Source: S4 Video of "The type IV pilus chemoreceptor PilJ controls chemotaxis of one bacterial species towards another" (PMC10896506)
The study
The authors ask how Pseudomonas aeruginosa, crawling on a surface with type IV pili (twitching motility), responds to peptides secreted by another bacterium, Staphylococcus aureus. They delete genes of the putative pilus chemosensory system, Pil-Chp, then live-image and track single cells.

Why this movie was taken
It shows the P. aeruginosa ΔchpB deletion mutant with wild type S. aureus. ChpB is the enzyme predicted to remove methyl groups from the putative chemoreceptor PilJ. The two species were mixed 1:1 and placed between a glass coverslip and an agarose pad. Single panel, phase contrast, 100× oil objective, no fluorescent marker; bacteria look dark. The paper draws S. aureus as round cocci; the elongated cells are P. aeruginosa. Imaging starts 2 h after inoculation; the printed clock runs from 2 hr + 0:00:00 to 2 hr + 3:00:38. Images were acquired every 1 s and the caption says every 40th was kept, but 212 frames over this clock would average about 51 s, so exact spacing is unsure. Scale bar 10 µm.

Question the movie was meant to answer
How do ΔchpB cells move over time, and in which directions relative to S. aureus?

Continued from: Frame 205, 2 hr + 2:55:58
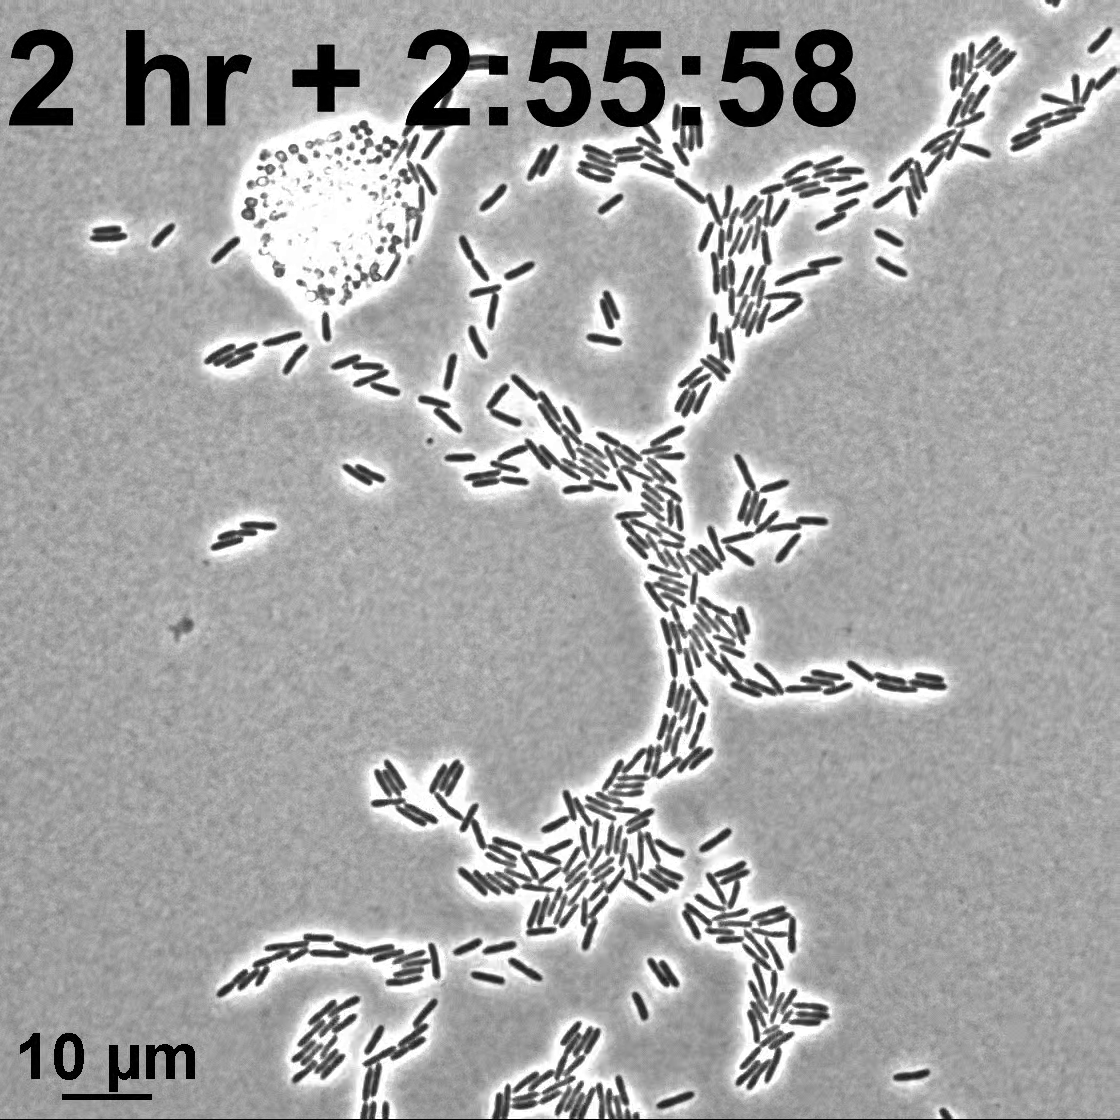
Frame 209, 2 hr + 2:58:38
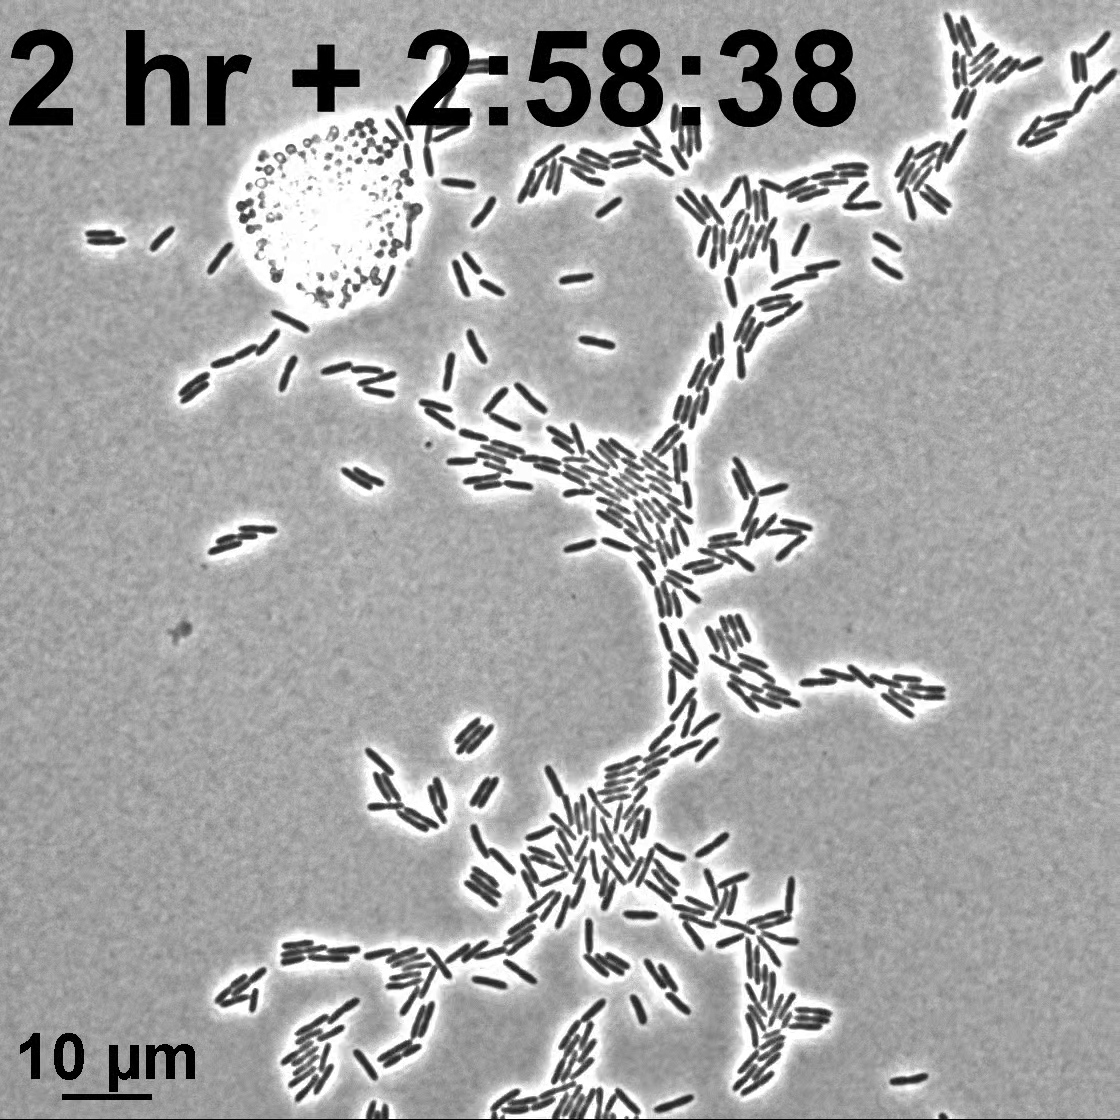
The ΔchpB rods are loosening their hold on *S. aureus* while the raft pulls its own cells together, so local visiting still does not become capture. At the lower tip, the end-on contact gave way to a rod lying roughly side-on just off the edge, and the neighbouring pair moved about 5 µm farther out. At the facing rim, several rods now splay outward instead of lying flush, and the cluster stays intact.

The three scouts' gathering was brief. Two probably left within 40 s, covering about 8 µm to meet another rod, while the third stayed put. That new group dispersed too, some of it probably into the front arm, which had extended toward it. Chance meetings explain this better than lasting attraction between rods.

Raft cells packed into an aligned block at the facing arm's base as the front and neck thinned. The far-flank lobe and its file broke off and stopped advancing, while two rear arms rejoined the fan. Pilus pulling on neighbours probably drives this reversible traffic, still without a shared heading.

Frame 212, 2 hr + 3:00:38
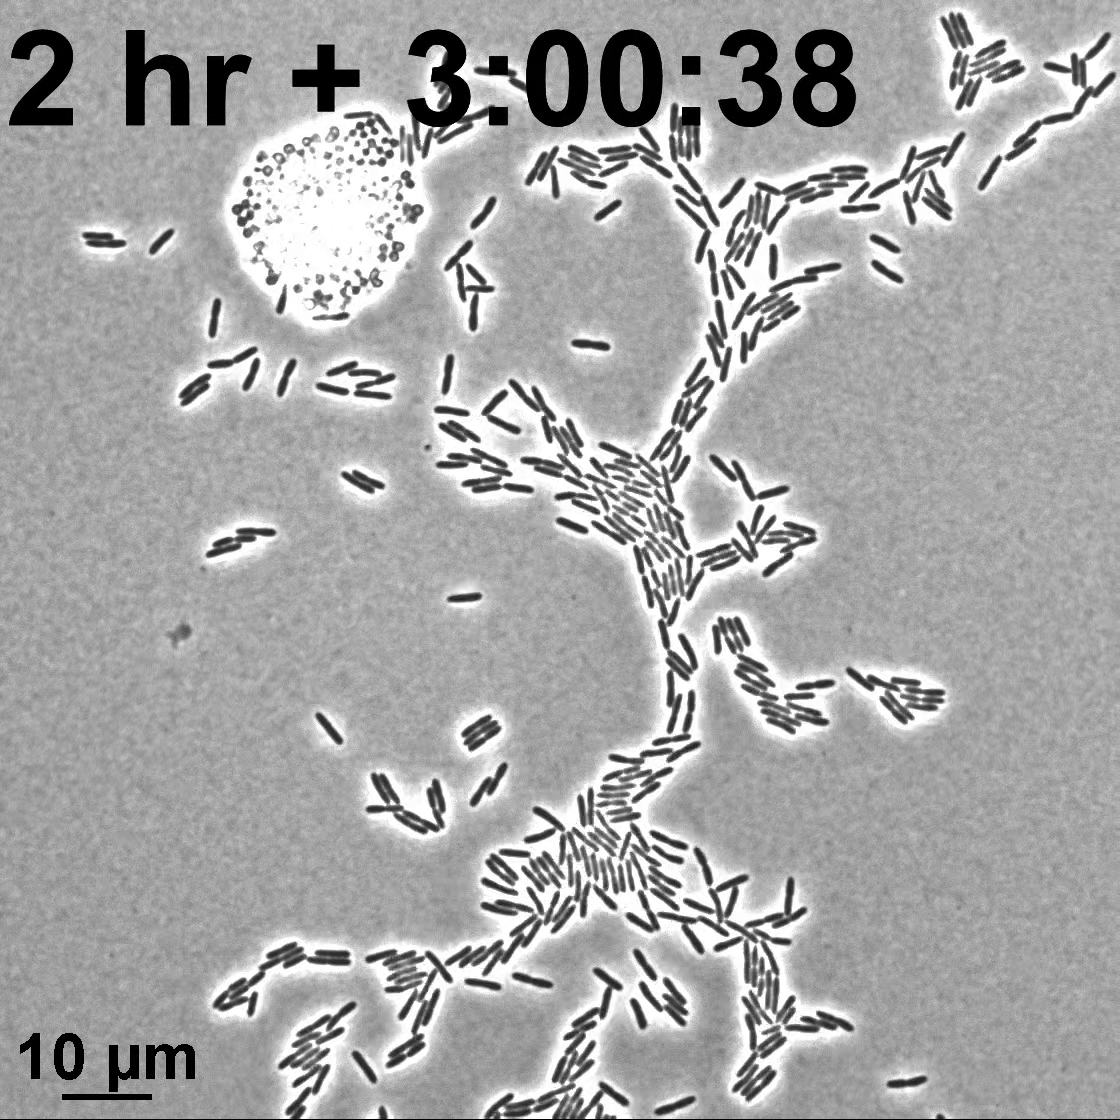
The ΔchpB rods end the movie highly motile but still without a shared heading. A lone rod left the raft's facing flank and covered about 14 µm at a steady 7 µm/min, moving sideways so that it came scarcely nearer *S. aureus*. A second left a small group beside the rear fan and moved about 6 µm, slightly toward the cocci. Of the two remaining scouts near the front arm, one probably rejoined that arm within 80 s.

*S. aureus* still exchanges visitors: rods along the facing rim left or slid, while others bunched farther around it and one now lies flush under the lower tip. The cluster stays intact.

The raft's neck opened and closed within two minutes, the fan absorbed a side packet, and the far-flank file broke as some rods drew back, so pilus pulling remains reversible.

Losing ChpB therefore spares twitching and permits visits. Weak direction sensing and chance encounters remain indistinguishable here without tracking and a wild-type comparison.

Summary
*P. aeruginosa* pulls itself over surfaces by extending, attaching and retracting type IV pili. Pil-Chp is thought to tune this pulling, with ChpB predicted to reset the receptor PilJ. Without ChpB, about 16 rods at 0:00 grew into several hundred by 3:00, at first doubling in roughly 37 min, yet growth alone cannot explain their spread. By 0:40 a raft probably separated across bare surface, and from 1:11 small side-by-side packets detached or swapped cells with the raft. By 1:52 groups were leaving in several directions, one of them to about 18 µm from *S. aureus*. From about 2:19 rods increasingly travelled singly or in loose pairs, and three rods made the first contact at 2:20:38. Visitors then slid around the rim for minutes, stood end-on, or left. Connected files linked the raft side to the cocci between 2:48 and 2:52, then broke. Meanwhile the main raft repeatedly tore and rejoined within minutes, probably through pili pulling on neighbours. The *S. aureus* cluster roughly doubled in width and was never visibly invaded. Pilus activity is inferred, because pili are not visible; the paper's ΔchpB ΔflgK movie shows similar group and single-cell dispersal without flagella, which supports it.

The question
ΔchpB cells clearly move: they cross gaps (0:40, 1:11, 1:52), first mainly as groups, later also singly, at up to roughly 7–9 µm/min. Their directions are mixed. Packets and files approached *S. aureus* (1:52, 2:19, 2:48–2:52), but others moved away or sideways throughout, and arms extend in most directions at 3:00:38. Of 73 single-rod steps longer than 1 µm that I could follow after 2:12, 35 led toward the cocci, and near the cluster the split was 16 of 32, so there is no measurable bias. In the paper's wild-type coculture movie, a compact raft instead released single rods mainly from the side facing *S. aureus*, and rods lined most of the rim within about 25 min. In its ΔchpB monoculture movie, the raft branched in many directions much as here. The pattern therefore fits motility spared and directional control impaired. With one movie per condition and touching cells untracked, weak residual attraction cannot be excluded.

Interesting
1. The raft's curved backbone keeps nearly the same course, within a few micrometres, from 1:52 to 3:00 although it breaks repeatedly, and files re-form along similar routes. Rods may follow matrix trails or surface furrows, or hold neighbours by pili. I am confident of the pattern, unsure of the cause. Test: stain Psl, compare psl and pilus mutants, and map path reuse.

2. Rods loosen from packed packets to single cells around 2:19, near *S. aureus* first but later elsewhere too. By 5 h after inoculation about 13–18 rods stood alone here, against one in the ΔchpB monoculture movie, and wild-type cells make the same switch near *S. aureus* (PMC6910820). The mutant may therefore still respond to secreted signals by dispersing, while losing direction. Moderately sure; crowding and chance remain possible. Test: track group size over time with and without *S. aureus* supernatant.

3. Rods circulate around *S. aureus* and leave, without opening the cluster. Wild-type rods in the companion movie also leave the cluster unopened by the end, so that part is probably not mutant-specific; what differs is that they accumulate around the rim. Sure that turnover occurs, unsure that contacts are shorter in the mutant. Test: compare dwell times at the rim with wild type and a complemented strain.

